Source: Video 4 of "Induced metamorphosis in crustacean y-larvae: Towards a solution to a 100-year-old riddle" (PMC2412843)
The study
Y-larvae (Facetotecta) are marine planktonic crustacean larvae whose adults are unknown. The authors collected them at Sesoko Island, Okinawa, exposed y-cyprids (the last larval stage known before) to the crustacean molting hormone 20-hydroxyecdysone (20-HE, effective range 1.04-2.08 µM) in seawater at 24-28°C, and followed what happened by photography, video and electron microscopy.

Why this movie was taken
It is one of several videos documenting living animals after hormone treatment. It shows one free ypsigon, the authors' name for the stage after the y-cyprid, now apart from its y-cyprid. Single-panel light microscopy, with no stain or fluorescent marker stated. The species, exact hormone dose, time since exposure, and microscope used for this clip (inverted, or Nikon with the animal on a glass slide) are not given. No clock or scale bar is visible in the two frames seen; the paper gives ypsigon length as 300-400 µm. Frame interval and playback speed are not stated; about half of the frames are duplicates.

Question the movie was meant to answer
What does a living ypsigon look like and do, if anything, once free of the y-cyprid?

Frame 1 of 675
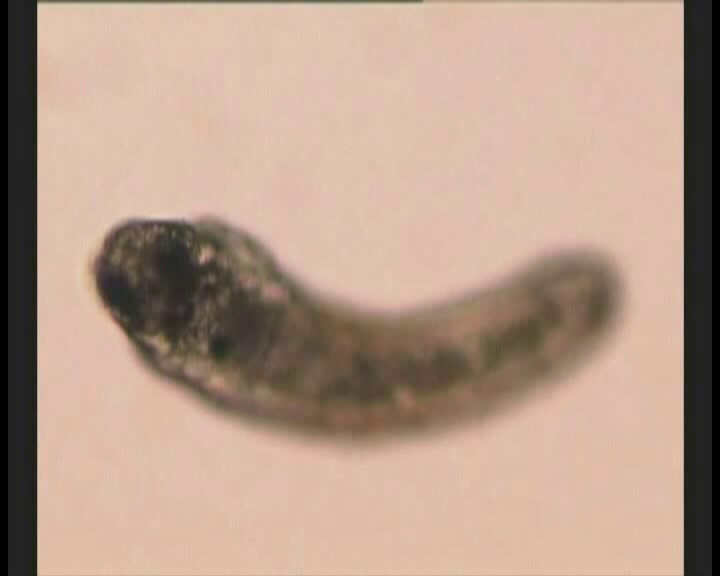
This ypsigon has discarded the body plan of a swimming arthropod. In other work, the y-cyprid carries a carapace, hooked antennules, compound eyes and jointed thoracic swimming legs. Here the animal is a limbless, unsegmented, slug-like body with a smooth, rounded outline. 20-HE is the active molting hormone: acting through its nuclear receptor in crustacean epidermis, it drives separation of the old cuticle and secretion of a new one. The added dose therefore probably triggered a molt the larva was already competent to make, rather than dictating the new form.

The body appears to have a thin, flexible covering, since it bends in a smooth arc without visible joints or plates. Unstained contrast comes from pigment, granules and tissue thickness. One end packs dense, granular material, and patchy dark masses continue along the axis within a paler outer layer. These may be stored reserves and remnants of larval organs, perhaps including eye pigment, but I cannot identify them. The dense end is probably the front: in another video of this study, a different ypsigon leaves its y-cyprid with the darkly pigmented end leading and the posterior part still in the husk, and the exit opening lies at the y-cyprid's anterior end (PMC9671813).

The animal is free, with no y-cyprid husk attached, and holds a curved posture. The question is whether it has working muscle: without limbs, it could move only by deforming its body wall. One frame cannot distinguish active bending from a resting curve.

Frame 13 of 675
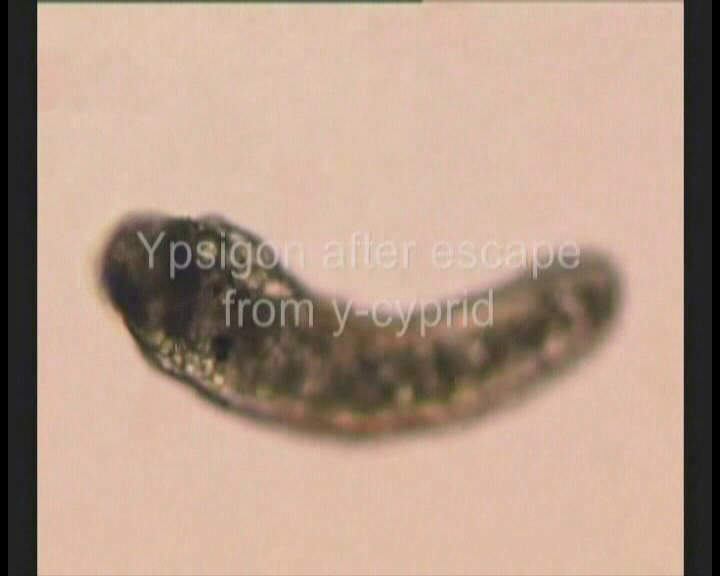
The ypsigon holds its curve through this short interval, with no clear bending, crawling or travelling contraction. Working muscle therefore remains undemonstrated, though a few moments of stillness do not rule it out.

More of its interior is now legible: the trunk sharpens while the tip of the dense end blurs, which fits a change of focal plane, although a slight roll or tilt of the animal could contribute. The dark axial material resolves into lumps with paler gaps, under an outer layer that stays smooth, so these look like internal clumps of tissue or reserves rather than body segments. Small refractile globules lie beneath the body wall near the dense end. They are probably lipid droplets, a plausible fuel for a stage with no visible feeding limbs. One compact dark spot behind that end keeps its place and could be residual eye pigment, but its identity is unproven.

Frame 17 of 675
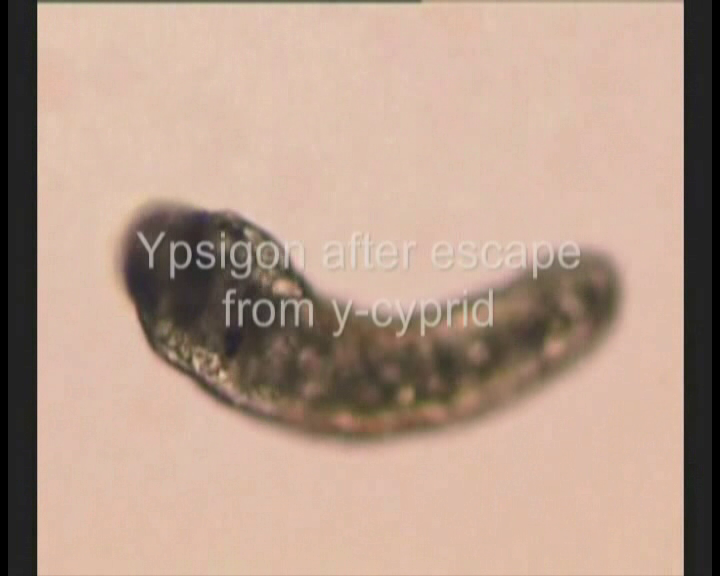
The ypsigon now moves under its own power. It draws its dense end back and in toward the concave side, tightening the curve there, while the middle of the trunk and the opposite end stay put. Drift or a water current would carry the whole animal, so a local contraction of body-wall muscle is the likely cause, answering the question the earlier notes left open. Without limbs or rigid plates, muscle shortening probably on the concave side would pull against fluid and soft tissue inside the flexible covering, a hydrostatic arrangement known from other soft-bodied animals.

The contents deform with the wall: the globules near the dense end crowd and shift, and the dark spot moves along and appears elongated, so it sits in pliable tissue. The dense tip also blurs, so some of its apparent shortening may be tilting out of focus. The bend starts slightly, then quickens, but one flexion does not yet show crawling or a repeated rhythm.

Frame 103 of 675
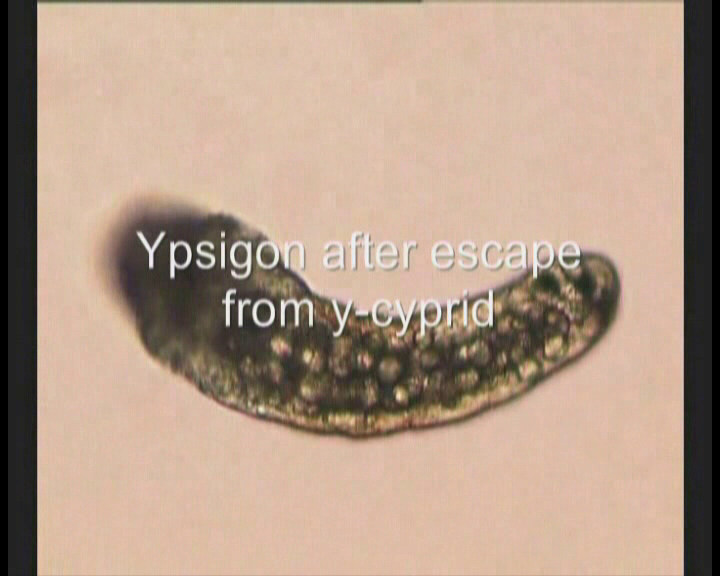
The ypsigon completes its small inward flexion, holds the pose for a while, then eases its dense end slowly back outward. The overall curve changes little, and no travelling contraction or crawling appears. The earlier flexion still stands as movement, because the dark spot and the sharp convex wall shifted together while the hinge and trunk stayed put. The slow easing is weaker evidence: it fits relaxation or recoil after that contraction, but the dense end is blurring and spreading at the same time, so part of it may be apparent.

Focus now settles on the trunk and slender end, revealing how the body is filled. Numerous rounded, refractile globules are packed between darker material almost to the slender tip, so the pale "gaps" I described earlier are at least partly globules. They are probably lipid droplets or vacuolated cells; barnacle cyprids, which also do not feed, carry globular "oil cells" (PMC3364257). A paler layer under a thin, sharp outer boundary follows the convex side, consistent with epidermis beneath flexible cuticle, and no joints or limbs appear.

The compact dark spot fades as the dense end blurs, so it probably lies at another depth rather than having been lost. Dark patches near the slender tip remain unidentified.

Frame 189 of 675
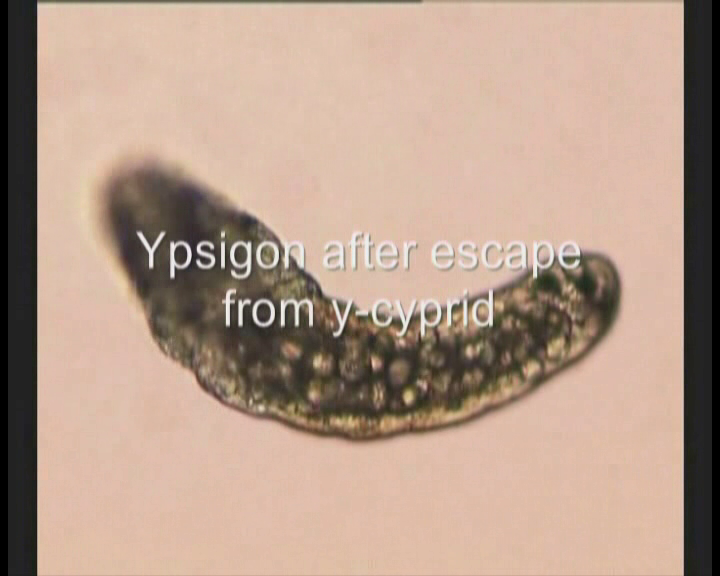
The ypsigon flexes again, then reverses the movement. The dense end swings slowly toward the concave side, pauses, eases back, then quickly reaches out into a longer, narrower shape. The trunk and slender end stay in place and in focus, so neither drift nor refocusing explains it. A second movement of the same end, in both directions, strengthens the case for a contractile body wall.

The convex wall behind the dense end, smooth before, now buckles into small scallops. The curve does not open during the reach and the dense end gets longer in outline, so these scallops do not report a shortening of the whole convex flank. Thin, slack cuticle gathering locally at the hinge fits better, with fluid and soft tissue probably transmitting the push that extends the end. Some of the apparent lengthening may be a raised tip swinging down toward the focal plane, since its blur eases, so true elongation is unproven. The scallops look like wrinkles, not segments. The animal moves repeatedly but has not yet crawled.

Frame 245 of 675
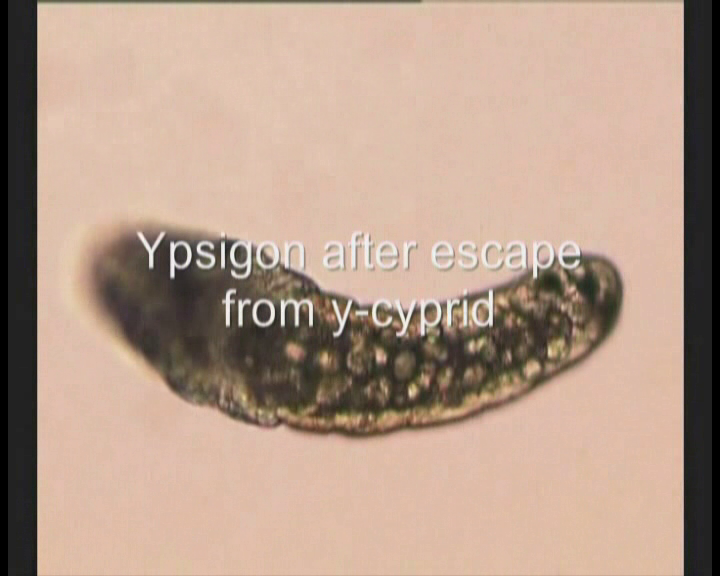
The ypsigon straightens by swinging its dense end outward, toward the convex side. After a stretch of only slight shifts, most of the swing comes in one quick stroke; the animal then pauses, recoils slightly inward and adds a smaller outward increment. The slender end and most of the trunk hardly move, so bending is concentrated behind the dense end.

The convex flank creases more tightly there, and its folds are drawn toward the trunk as the opposite flank opens. That fits longitudinal muscle on the convex side shortening and crumpling a thin, pliable cuticle. Elastic recoil as concave-side muscle relaxes could contribute, but the quick stroke and the stepwise continuation suggest active contraction. The nearest trunk globules keep their arrangement, so the contents are not visibly surging along the body.

The dense end blurs again, so it probably also tilts out of the focal plane, making the bend three-dimensional. It reaches no clearly greater length, favouring bending over elongation. With no net travel, this is probing or flexing, not yet crawling.

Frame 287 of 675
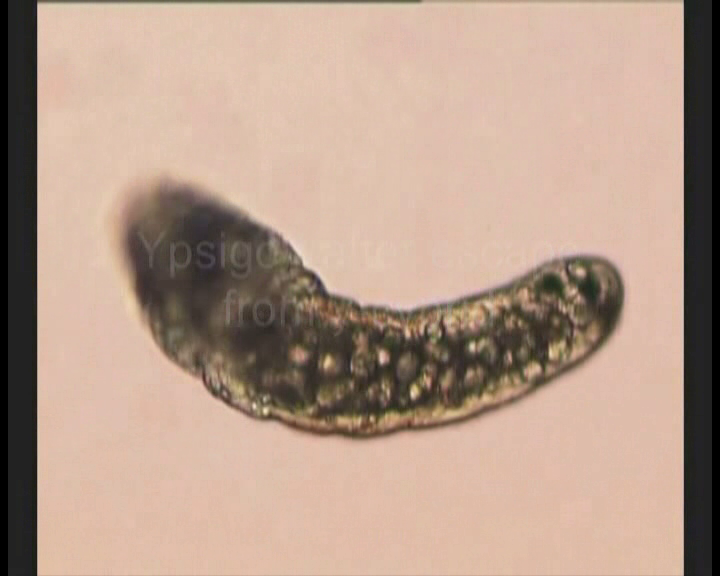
The ypsigon first straightens further and then reverses its bend. Its dense end drifts slowly outward for more than half of the interval, reaching the straightest posture so far, then turns and swings strongly toward the concave side, with most of the movement in the final stroke. Outward and inward bends have now alternated, which strengthens the case for muscles on opposite flanks working in turn. Concave-side longitudinal muscle probably shortens in the reversal as the convex side relaxes; elastic recoil might start the return from so straight a pose but would not readily explain its acceleration past the starting angle.

The concave wall now puckers into small folds at the hinge behind the dense end, as expected where a thin cuticle is compressed. The convex flank opens out toward the tip but keeps creases nearer the trunk, so its wrinkles are not simply a readout of momentary shortening; the cuticle may be loose there.

Globules just behind the hinge and the slender end barely move. The bend therefore stays local, with no peristaltic wave or net travel. The tip remains blurred, so part of the swing may be out of plane.

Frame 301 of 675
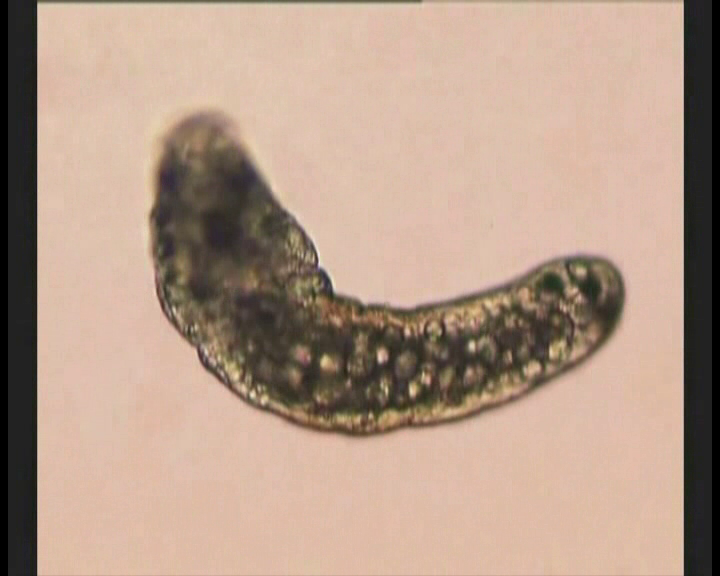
The ypsigon drives the same inward bend further. The dense end swings toward the concave side at a steady pace through most of the interval and slows only near its end, while the slender end and mid-trunk keep their places. Concave-side longitudinal muscle probably goes on shortening. The bend now far exceeds the opening posture, so passive recoil alone explains so large a swing less well.

At the hinge, the small puckers deepen into a sharp cleft with a rounded bulge of body wall beside it. Thin cuticle and the soft tissue under it are thus folding together, with no rigid plate to resist. The convex flank lengthens around the bend yet keeps fine scallops toward the tip, supporting slack cuticle there.

The dense end also sharpens and looks narrower, so it has probably tilted back toward the focal plane. Its interior resolves into separate dark masses, one of which may be the earlier spot. Trunk globules hardly shift, so bending remains local, without travel.

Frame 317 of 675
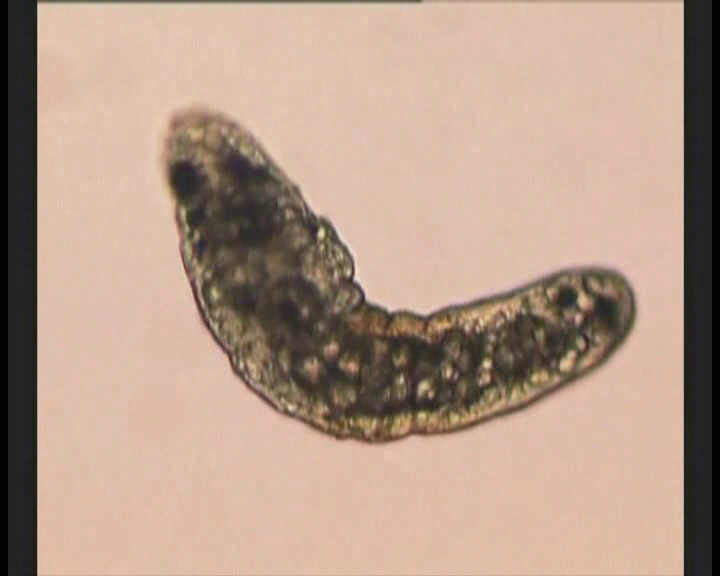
The ypsigon now shortens its trunk. The dense half is carried toward the slender end with little further turning, and the hinge moves toward the slender tip more than that tip moves away, so the concave side between them shortens. Its wall, nearly smooth before, gathers into small folds beyond the hinge cleft. Longitudinal muscle there is probably contracting; on the opposite flank the scallops toward the dense tip flatten. Activity is therefore no longer confined to the front hinge.

The contents deform too: a recognisable trio of globules near the hinge rotates and spreads into a triangle, as expected if soft tissue transmits the force. The whole body also slides the same way, the dense half by about a twentieth of body length and the slender end by about half that. A free body pulling itself shorter need not shift as a whole, so drift or a push against something unseen may add to it; it is not yet crawling.

The dense end tilts back into focus, resolving a compact dark spot against the convex wall, possibly residual eye pigment.

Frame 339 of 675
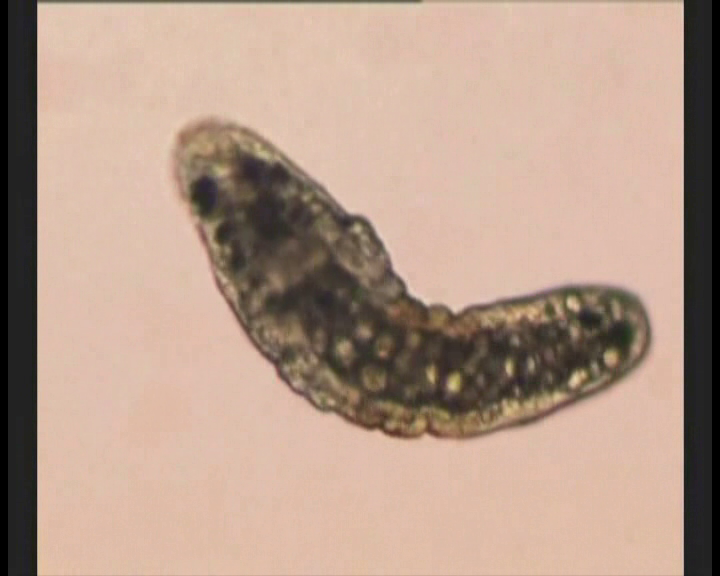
The ypsigon unbends from both ends, then pulls in its trunk. At first the dense half turns outward while the slender end swings the opposite way by a similar amount, so the angle between them opens. The convex flank behind the dense half crumples back into scallops as the cleft on the concave side opens slowly, consistent with convex-side longitudinal muscle shortening as its opponent relaxes. After a near-hold comes a quick stroke: the dense half and hinge shift together toward the slender tip, which moves the same way but only about half as far or less. The concave trunk wall between hinge and tip shortens and keeps its folds.

The trunk also looks slightly thicker, as a fluid-filled body should if it shortens at nearly constant volume, although globules change focus in the same stroke, so tilt may contribute. The bend now lies further along the trunk, with the bulge beside the old cleft flattened. Probably different muscle regions contract in sequence. This is the first hint that bending can progress lengthwise, but one shift is not a peristaltic wave, and the small displacement does not demonstrate crawling.

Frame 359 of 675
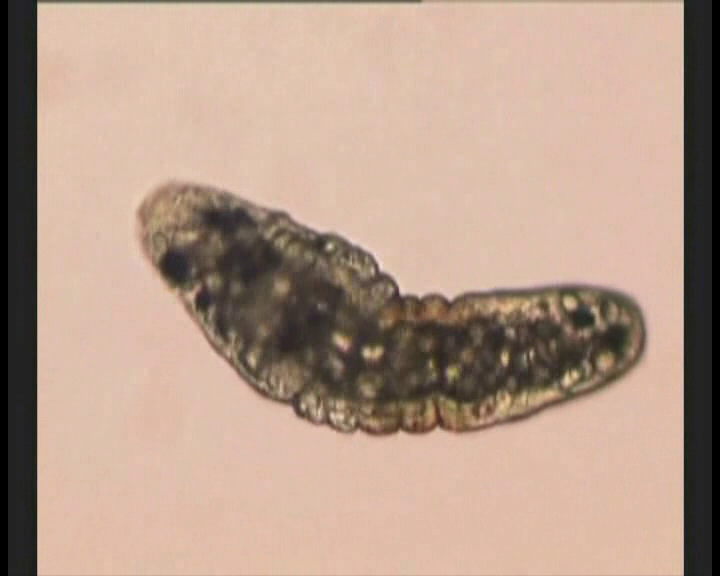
The ypsigon first finishes pulling itself together, then straightens from mid-trunk. Its two ends keep sliding toward the slender side, and the bend tightens a little. The dense half then turns outward while the slender end swings the other way, which opens most of the angle. A quick stroke closes the interval, and in it the whole animal jerks back toward its dense side: the dense half moves furthest and briefly smears, but the trunk and slender end go with it, so this stroke is largely a body shift with little further opening. It could be a release of the preceding contraction, with some passive movement of the water or the animal.

During the unbending, longitudinal muscle on the convex side probably shortens as the opposite side relaxes. The wall there gathers into deeper, closer folds, and its clearest notch shifts toward the slender tip, so shortening appears to extend into the trunk.

The concave wall keeps small folds even as the bend opens, leaving both flanks crimped at roughly the same level. Some longitudinal muscle there may still be tense, or the cuticle may simply be loose; the crimping alone does not show segments. Globules inside the bend shift and reorient with the surrounding tissue. The jerk reverses much of the recent slide, so the animal still has not crawled.

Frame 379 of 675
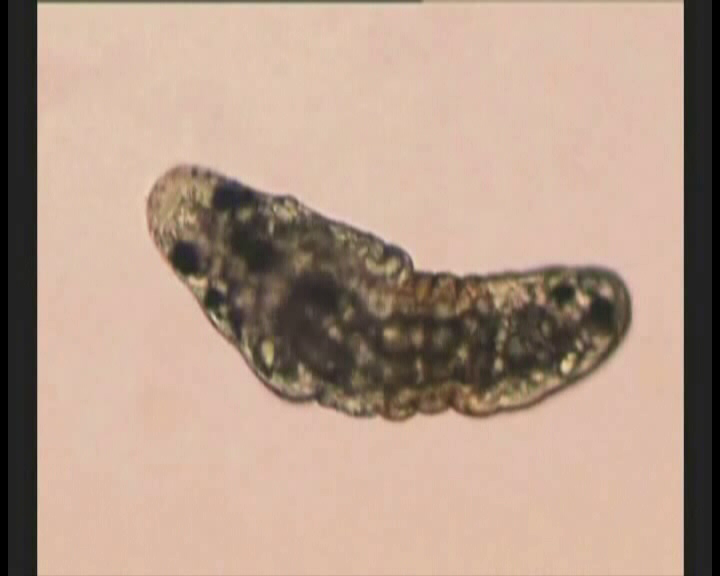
The ypsigon now pulls its trunk shorter rather than bending it further. The two ends draw slightly closer, first as the dense half shifts inward and then as the slender tip retracts. Most of this happens in the first half of the interval, and a near-hold follows. The dense half keeps its length while the stretch from the hinge to the slender tip shortens and broadens. Longitudinal muscles on both flanks are therefore probably contracting together, with the enclosed fluid and tissue pushing the wall outward. Tilt may add some foreshortening, since several globules fade out of focus.

Inside the crimped zone, globules come into view in regular rows separated by darker transverse bands that roughly match the wall folds. My earlier reading of the folds as mere wrinkles may be too simple: they could follow repeated muscle or leftover trunk segmentation, though compression could also order the contents.

Several compact dark spots have sharpened in the dense half, so no single one can be assigned to an eye. The final small shift moves the whole body and could be drift; crawling remains unshown.

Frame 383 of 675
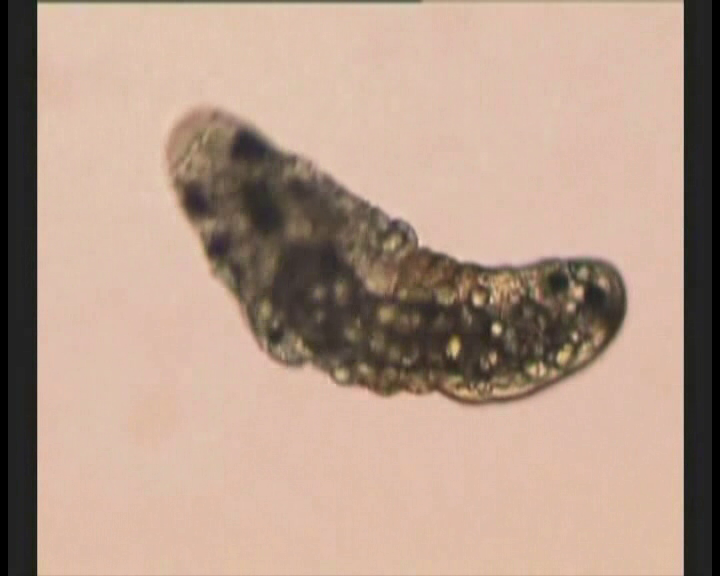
The ypsigon bends inward again, swinging its dense half toward the concave side about the crimped mid-trunk. More than half of the swing comes in the first step. The dense half keeps about the same length, and its dark spots keep their spacing, so it turns largely as a unit while the trunk supplies the bend. Longitudinal muscle on the concave flank probably shortens again while its opponent relaxes: the neat pleats there bunch into a tighter, less regular clump. The slender tip moves much less, and the whole trunk shifts slightly, perhaps as a reaction to the swing.

The dense end blurs as globules in the slender half sharpen, so focus, tilt or a slight roll has changed too. New globules appear over the large dark trunk mass, while the transverse bands become less distinct. Repeated internal units remain possible, but the pattern's dependence on posture and focal depth weakens the segmental reading I raised earlier.

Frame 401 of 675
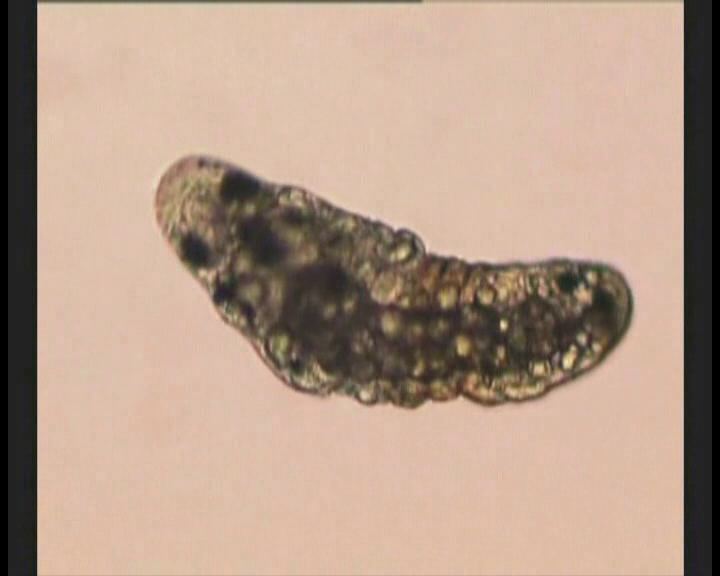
The ypsigon swings its dense half back outward, so the deep inward bend of the last note relaxes. It first creeps slightly further inward, then makes most of the return in one quick stroke and eases outward more slowly. The dark spots in the dense half keep their spacing, so it again turns nearly as a unit on the crimped trunk. Convex-side longitudinal muscle probably shortens as the concave side relaxes; elastic recoil could explain much of this return.

The clumped concave pleats spread back into a neat row. On the opposite flank, scallops reach onto the formerly smooth wall of the slender half, suggesting that compression extends further along the trunk there. Both flanks stay crimped, so loose cuticle or lasting muscle tension remains possible. The regular pleats return as the bend opens, again showing dependence on posture without proving segments.

The dense half sharpens as it tilts or focus shifts, revealing globules along its convex edge too. Small whole-body shifts still do not amount to crawling.

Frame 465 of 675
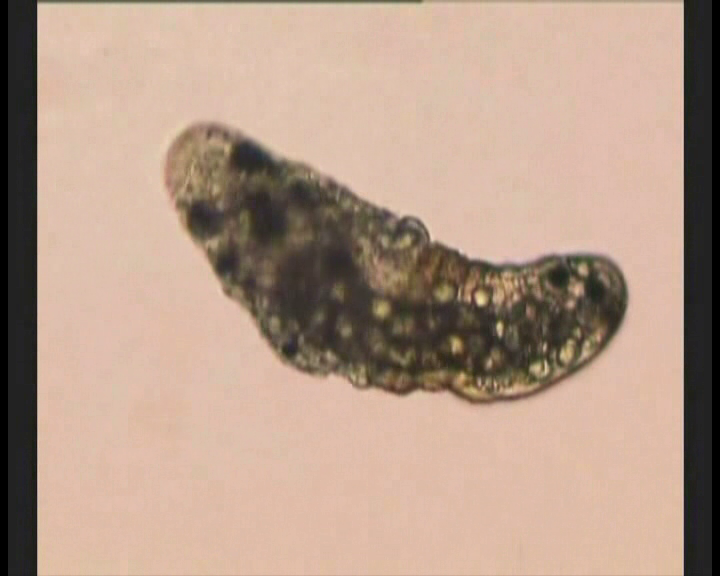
The ypsigon now rocks its dense half back and forth: outward, inward past its starting angle, outward again, then sharply inward to the present pose. This is the clearest repetition so far. Two similar cycles suggest a motor pattern in which longitudinal muscles on opposite flanks alternate. Recoil could assist either stroke but could not sustain the cycling. The first inward swing builds over two steps, while the last covers a similar arc in one.

The slender tip draws back slightly with each inward bend and returns with each outward one, so the crimped trunk probably shortens along its concave side. The dense half is sharpest near the outward ends of its swing, but its blur lags the bend: it is still fairly clear as the first inward swing builds and is most blurred partway through the return. The slender end stays equally sharp throughout, so refocusing is not the cause. The dense half probably lifts and dips while it bends, perhaps through oblique pull, tracing a loop rather than a flat arc.

The rounded bulge and neighbouring pleats on the concave wall stay at the same sites throughout, favouring preferred fold lines in the cuticle, though not proving segments. The body still makes no net headway, perhaps because it lacks anything to push against.

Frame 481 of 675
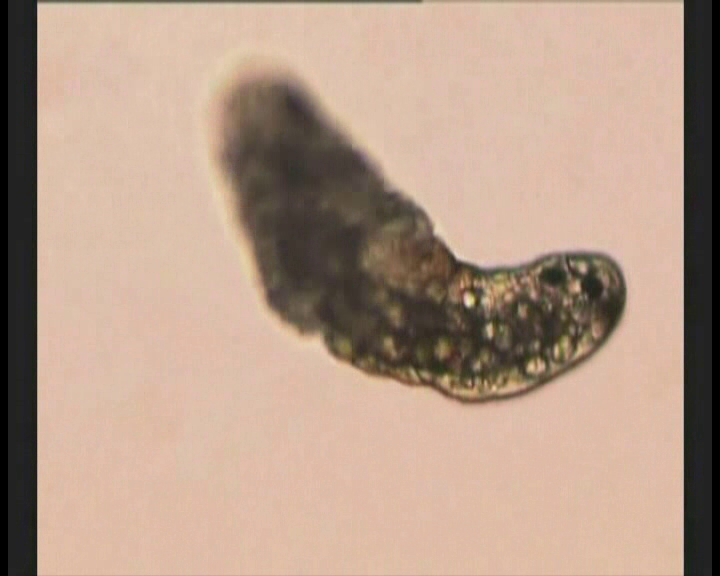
The ypsigon bends inward again, and this stroke accelerates. The dense half creeps toward the concave side at first, then covers most of its arc in the last two steps, while the slender end stays almost in place and draws back only a little. Concave-side longitudinal muscle in mid-trunk is probably shortening at a rising rate as its opponent yields; passive recoil would more likely start fast and slow down.

The dense half blurs progressively as it swings, while globules and the two dark spots in the slender tip stay sharp. Refocusing would have affected both ends, so the blur supports the coupled tilt proposed earlier: the body bends and twists or lifts together, as oblique or unequally active muscle could produce.

On the convex flank, scallops along the trunk flatten as that wall stretches, yet a notch with a shoulder of tissue develops where the tilted half meets the trunk. The body wall may be kinking there under the out-of-plane bend. The animal again pivots on its trunk without crawling.

